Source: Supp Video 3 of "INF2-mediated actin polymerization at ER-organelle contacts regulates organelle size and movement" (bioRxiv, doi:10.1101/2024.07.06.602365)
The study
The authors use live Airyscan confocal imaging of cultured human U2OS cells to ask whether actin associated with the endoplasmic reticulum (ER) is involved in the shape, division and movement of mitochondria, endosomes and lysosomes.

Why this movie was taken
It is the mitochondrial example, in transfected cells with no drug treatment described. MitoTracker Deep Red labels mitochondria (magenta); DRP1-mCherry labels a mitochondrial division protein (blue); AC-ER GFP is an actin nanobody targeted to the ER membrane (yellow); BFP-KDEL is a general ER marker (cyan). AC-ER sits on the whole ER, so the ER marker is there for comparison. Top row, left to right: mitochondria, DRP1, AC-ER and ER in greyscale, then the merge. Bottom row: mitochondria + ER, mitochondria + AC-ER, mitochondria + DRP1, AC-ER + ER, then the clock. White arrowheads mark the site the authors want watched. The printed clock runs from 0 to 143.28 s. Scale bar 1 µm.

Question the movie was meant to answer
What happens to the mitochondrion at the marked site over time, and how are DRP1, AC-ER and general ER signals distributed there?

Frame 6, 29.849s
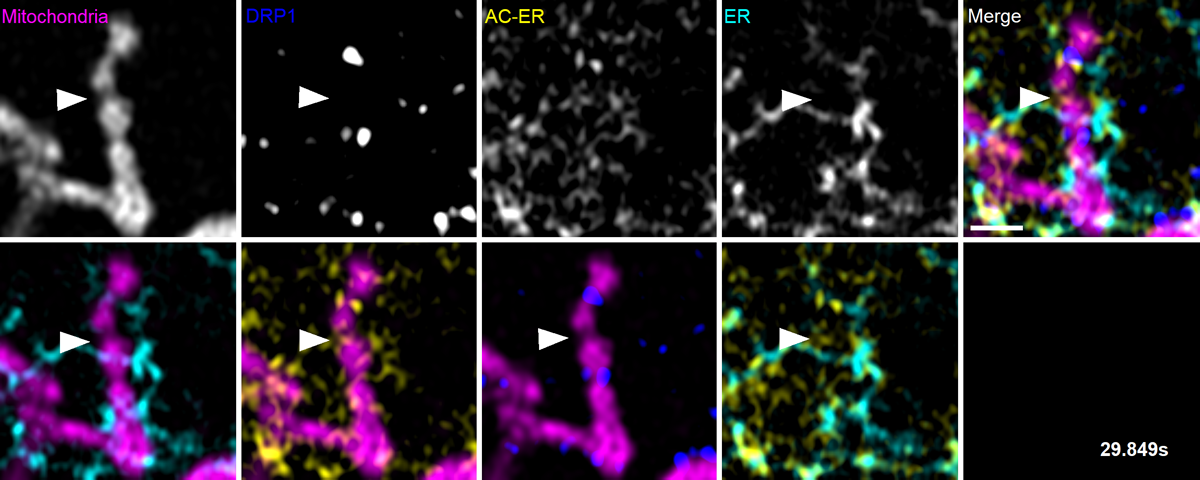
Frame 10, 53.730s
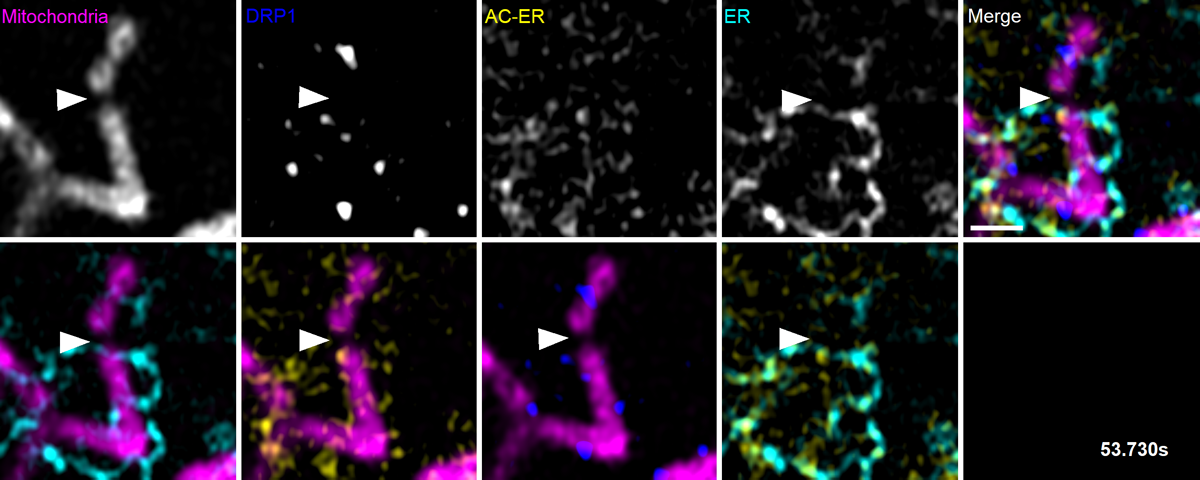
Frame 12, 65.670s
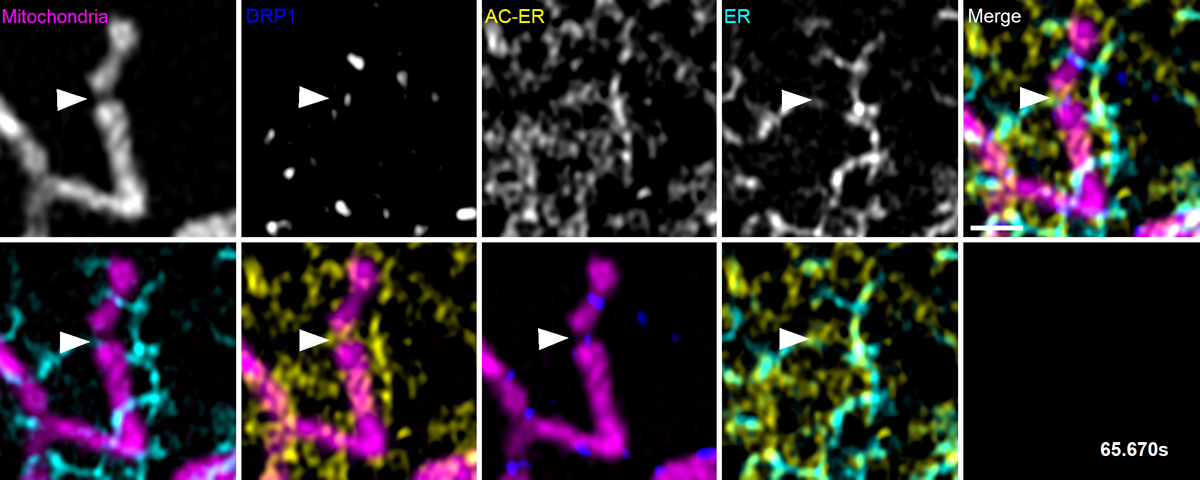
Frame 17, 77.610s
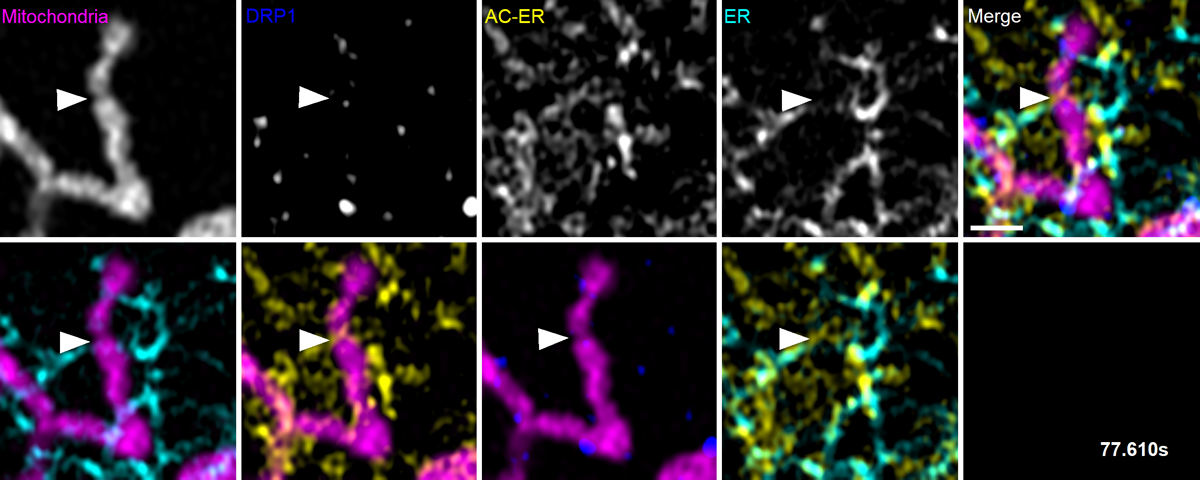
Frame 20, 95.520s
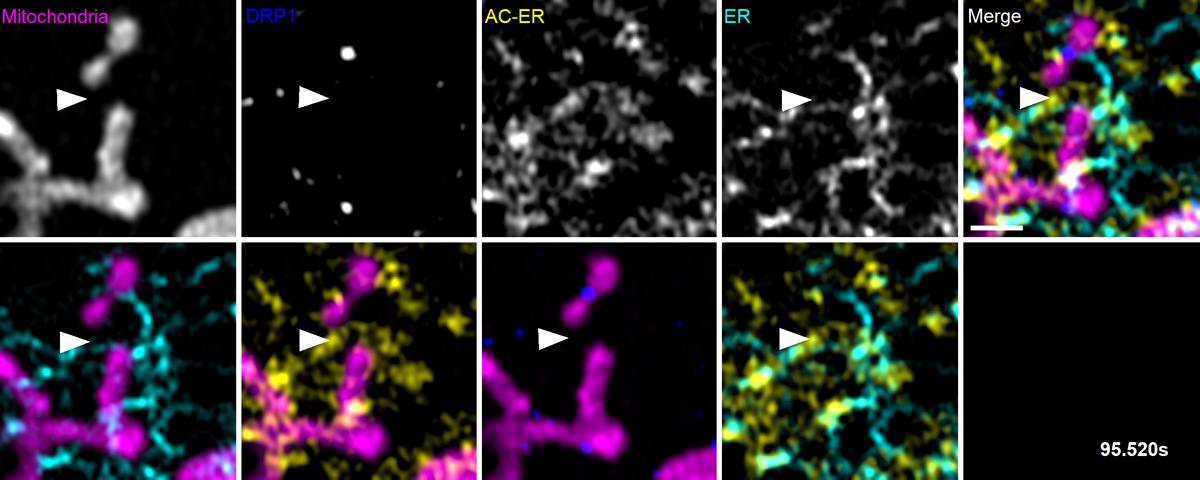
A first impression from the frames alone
AC-ER enrichment appears to travel along the neighbouring ER past the division site just before the cut. Frames: at 60 s a bright AC-ER streak lies on ER beside the tip half of the arm. At 66 s it extends past the neck, at 72 s its brightest part lies basal to the neck, and by 78 s the brightest patches are further basal. The shift is roughly a micrometre in about 18 s, and the arm splits by 84 s. BFP-KDEL shows ER along this path but no matching bright zone moving down it. Earlier work describes actin waves sweeping over mitochondria, so a moving zone of actin assembly on ER is plausible (inference). The neck signal could then be the edge of a passing wave rather than a site-specific assembly. The notes treat these patches as separate flares.

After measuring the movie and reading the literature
Actin "wave" along the ER looks like flickering
In the one filmed mitochondrial division, the actin probe on the neighbouring ER brightens and its brightest part shifts about 0.7 µm toward the mitochondrion's base over three exposures, but the tip patch never leaves and such shifts occur at chance level, so a travelling wave is not shown.

The tests that would settle this cannot be run on these files: faster volumetric imaging, a second actin probe, and an ER-membrane GFP without the actin nanobody. The tests that could be run mostly came out against a travelling zone. Everything below concerns one division in one movie.

The first reader saw a zone of ER-bound actin probe (AC-ER) slide along the ER beside a mitochondrial arm, from tip to base, in the 18 s before the cut. Part is in the pixels. AC-ER beside the arm rises from 0.82 to 1.53 of the frame mean between 54 and 78 s, while the general ER marker's share is flat. From 66 to 78 s the brightest spot moves about 0.7 µm basally, and the lit segment's upper end retreats.

The longer journey is absent. Frames 14-16 are copies, leaving four exposures. At 60 s three patches are already lit, the basal one brightest. The tip patch stays put in all four exposures, as bright at the end as at the start. The segment's basal end does not advance.

Short slides like this one are expected by chance: 2 of 92 windows, this event included, against 3.4% when time is shuffled. A direction test finds every injected blob moving at the claimed speed over four frames, but for 60-78 s the real value is matched by 12.5% of windows. The 66-78 s window is unusual (1.6%), which favours a brief slide, but it was chosen afterwards and the next windows point the other way. Similar skews appear rarely in the endosome and lysosome movies, also in the ER marker.

Nor is the local enrichment special to the cut: 10 of 25 frames reach 1.4 or more. AC-ER also fades over 54 s, then more than doubles in all nine tiles in one 6 s step. The published mitochondrial wave moves 3.7 µm/min, about 0.37 µm per frame, too slow to light a 4.5 µm field at once. A focal change is possible but unproven, since mean mitochondrial signal hardly moves.

Supp Fig. 1C shows the 72 s streak but measures only the neck; no wave is mentioned. The best reading is patches varying independently on a remodelling ER tubule after a field-wide return of signal. A 12 s basal slide stays possible; its cause, and any link to the cut beyond timing, are untested.

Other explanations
1. One continuous streak whose maximum slides basally 0.5-0.7 µm in 12 s (about 15%). For: overlapping segments, retreating upper end, skew 0.213. Against: three exposures, post-hoc window, fixed basal end, chance-level slide rate, reversed skew in the next windows.
2. A passing mitochondrial actin wave (about 5%). For: 0.058 µm/s is about 3.5 µm/min, close to the published 3.7 µm/min. Against: that front would move about 0.37 µm per frame, yet the 4.5 µm field brightens in one frame; the tip patch stays. No independent actin probe or wave marker was imaged.
3. Bulk drift: rejected; mitochondrial shift is 0.4 px or less per step.
4. ER remodelling carrying the membrane probe: not excluded as a contributor; ER skew in the same windows is -0.07 and -0.02, which speaks against it as sole cause.
5. Bleaching alone: cannot give a 2.3-fold rise.

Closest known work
Nearest: PMC11076292 (Coscia 2024, opened by passages): interphase actin wave over HeLa mitochondria, 3.7 µm/min, about 158 µm². Same: actin zone, fission, similar nominal speed. Differs: cell-scale Lifeact wave, not a sub-micrometre shift on one ER tubule. What would be left as new is only the ER-tubule slide, which is not established here.
PMC5056443 (Moore 2016, opened by passages): actin cycles through mitochondrial subpopulations for about 3-5 min; actin and ER peaks overlap at a constriction.
PMC5140269 (Wales 2016, opened by passages): calcium-triggered transient INF2 actin at the ER; calcium was not measured here.
PMC4755738 (Ji 2015, opened by passages): Drp1 puncta, not ER actin, move along mitochondria at 46.9 nm/s.
PMC11245118 (source preprint, opened): ER-actin called transient; no propagation reported in the passages searched.

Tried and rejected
ER-ridge kymograph: no continuous diagonal band from tip to base. Chain test with 3 peaks is uninformative, because 68-73% of AC-ER windows pass. Brightest-only 4-frame test is weak (7/21 injected movers found), so its negative result counts little; the skew test is the powered one. Bulk drift rejected. A check's skews for the other movies are void (panel separator mistaken for scale bar), redone in a check. Focus change could not be proved. Not possible with these files: faster or volumetric imaging, an independent actin probe, ER-membrane GFP without the nanobody, Arp2/3 or formin inhibition. Eight searches of open PMC; the original AC-ER probe paper was not found.

